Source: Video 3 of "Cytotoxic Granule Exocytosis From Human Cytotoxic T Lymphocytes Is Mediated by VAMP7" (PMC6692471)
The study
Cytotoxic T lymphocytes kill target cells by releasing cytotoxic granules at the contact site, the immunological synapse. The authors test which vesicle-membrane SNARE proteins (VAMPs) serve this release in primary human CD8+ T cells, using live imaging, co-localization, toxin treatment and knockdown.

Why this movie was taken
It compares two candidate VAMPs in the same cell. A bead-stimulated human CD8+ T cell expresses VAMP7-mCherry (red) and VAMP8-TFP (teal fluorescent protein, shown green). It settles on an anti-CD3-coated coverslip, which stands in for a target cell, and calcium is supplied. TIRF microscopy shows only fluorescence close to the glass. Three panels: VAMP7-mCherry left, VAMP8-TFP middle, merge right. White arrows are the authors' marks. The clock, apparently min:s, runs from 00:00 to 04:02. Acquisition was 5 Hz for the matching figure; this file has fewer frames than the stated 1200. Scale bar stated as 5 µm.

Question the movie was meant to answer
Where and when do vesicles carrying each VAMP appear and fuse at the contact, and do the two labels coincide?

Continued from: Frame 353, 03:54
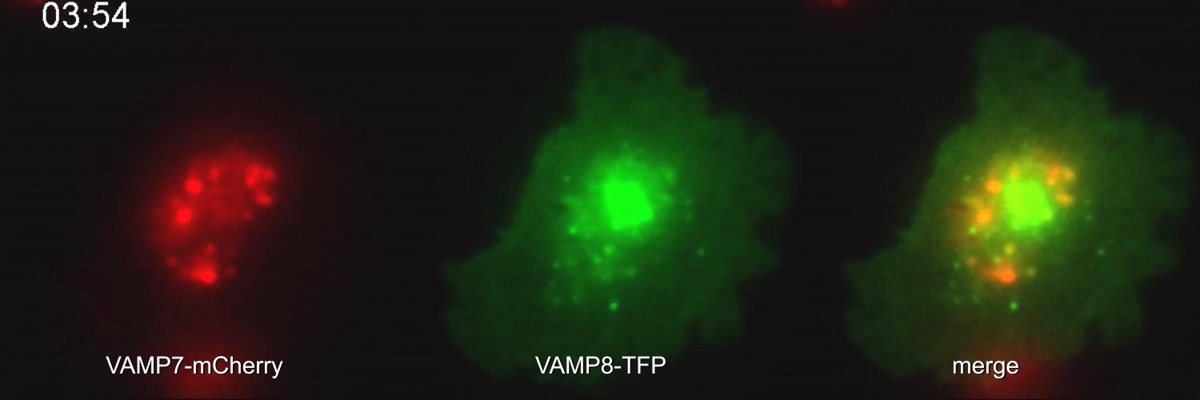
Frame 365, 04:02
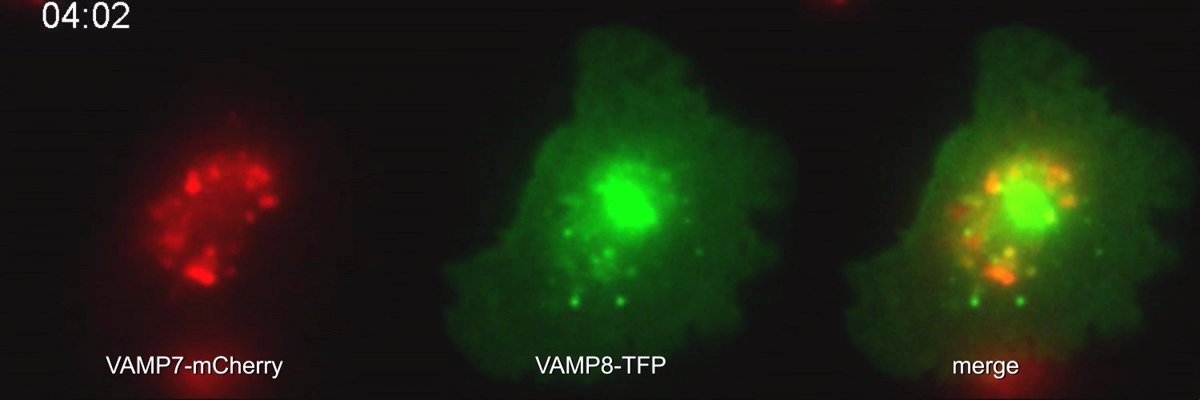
The T cell's left-flank VAMP7 flares again, and this time a docked-looking organelle is lost. A broad, bright VAMP7 patch appears within a second at about 03:58 just outside that organelle, blurs by 03:59 and is only haze by 04:01. The neighbouring organelle keeps its full brightness as the patch appears, then dims with it over the next two to three seconds and is no longer distinct, with no clear VAMP8 punctum matching either. Fusion of the neighbour alone would not explain the patch, because VAMP7 shows beside it before the organelle loses any. The patch resembles the reversible flare at this site about ten seconds earlier, so brief descent and withdrawal of a deeper cluster is the likelier source. The organelle's loss could still be fusion, or withdrawal along with the cluster. A weak body re-forms lower on the flank by 04:02.

The lower elongated VAMP7 body and the right-hand group hold position, so the change is local, and their tethering continues. The upper-left organelle gains a small abutting neighbour. VAMP8 keeps its core, and a new punctum strengthens beside a persistent one below it by 04:02, both without VAMP7, probably recycling carriers.

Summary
The T cell spreads on anti-CD3 as if on a target, its VAMP8 footprint growing more than threefold, and brings two largely distinct vesicle populations to its synapse. At 00:00 the footprint is small and VAMP7 is mostly a diffuse glow. From about 00:01 sharp VAMP8 puncta stand out, some fuse, and the rest gather centrally (to 00:31). Apart from one early punctum (00:03–00:27), VAMP7 comes later: larger bodies, probably late endosomes, lysosomes or cytotoxic granules, sharpen at the contact from 00:34–00:37. VAMP8 then builds a bright core (by 00:49), probably recycling endosomes arriving with the unlabelled centrosome. By 01:48 VAMP7 organelles form a crescent around this core, an arrangement that lasts to 04:02.

Both populations turn over. Single VAMP7 organelles are lost near 00:51, 00:59, 01:01, 01:39–01:43 and 02:35, and left-flank VAMP7 flares at 03:47 and 03:58. VAMP8 puncta come and go faster. In other work, calcium triggers granule release, but the moment calcium was supplied is not marked here, so I cannot link it to these events.

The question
Largely answered for VAMP8, partly for VAMP7. VAMP8 carriers arrive first, are more numerous and scatter widely. They also fuse first: puncta spread into fading clouds at fixed sites from 00:04–00:05, again at 00:08, 00:15, 00:18, 00:24, 00:52, 02:34 and 02:51, and most clearly at 03:01–03:04. VAMP7 organelles stay near the core, and their first fusion-like loss, with a brief halo, comes about 45 seconds later (00:49–00:51). A second, with a broader cloud, follows at 00:57–00:59. The abrupt losses at 01:39 and 02:35 show little or no spread, so retreat remains possible there. The order matches other CTL work in which recycling endosomes fuse before cytotoxic granules (PMC5241346).

Many spots carry one label, but mixed ones are not rare: the early punctum, the organelles lost at 00:59 and 02:35, and two puncta below the core. Haze prevents judging overlap in the core itself. Granules are unlabelled here, so this movie cannot say which VAMP releases them. In a companion movie of this study, nearly every granzyme B spot also carries VAMP7, and a review names VAMP7 as the granule SNARE in human CTLs (PMC10233144).

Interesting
1. VAMP8 outlines the whole footprint to its lobed edge, whereas VAMP7 shows no such outline (00:31–04:02). Repeated fusion that spreads VAMP8 into the membrane could supply this, with VAMP7 mostly kept on organelles. Moderately sure; expression level could contribute. Test: surface labelling of lumenally tagged VAMPs, and endocytosis block.

2. VAMP7 organelles ring the VAMP8 core. Late endosomes may dock around a pericentrosomal recycling compartment, perhaps receiving material from it. The pattern is clear; the identity and any exchange are guesses. Test: label centrosome, Rab11, LAMP1 and granzyme B, then depolymerize microtubules.

3. Two puncta below the core carry both labels and outlast their neighbours. The upper holds its place for about two minutes (00:51–02:52) before slipping outward with both labels together; the lower stays near one site from about 01:25 to 04:02. They may be docked but lack a priming factor such as Munc13-4, or simply be tethered to cytoskeleton. Their stability is fairly sure; the cause is not. Test: pH-sensitive VAMP tags with calcium imaging, Munc13-4 co-labelling and knockdown.

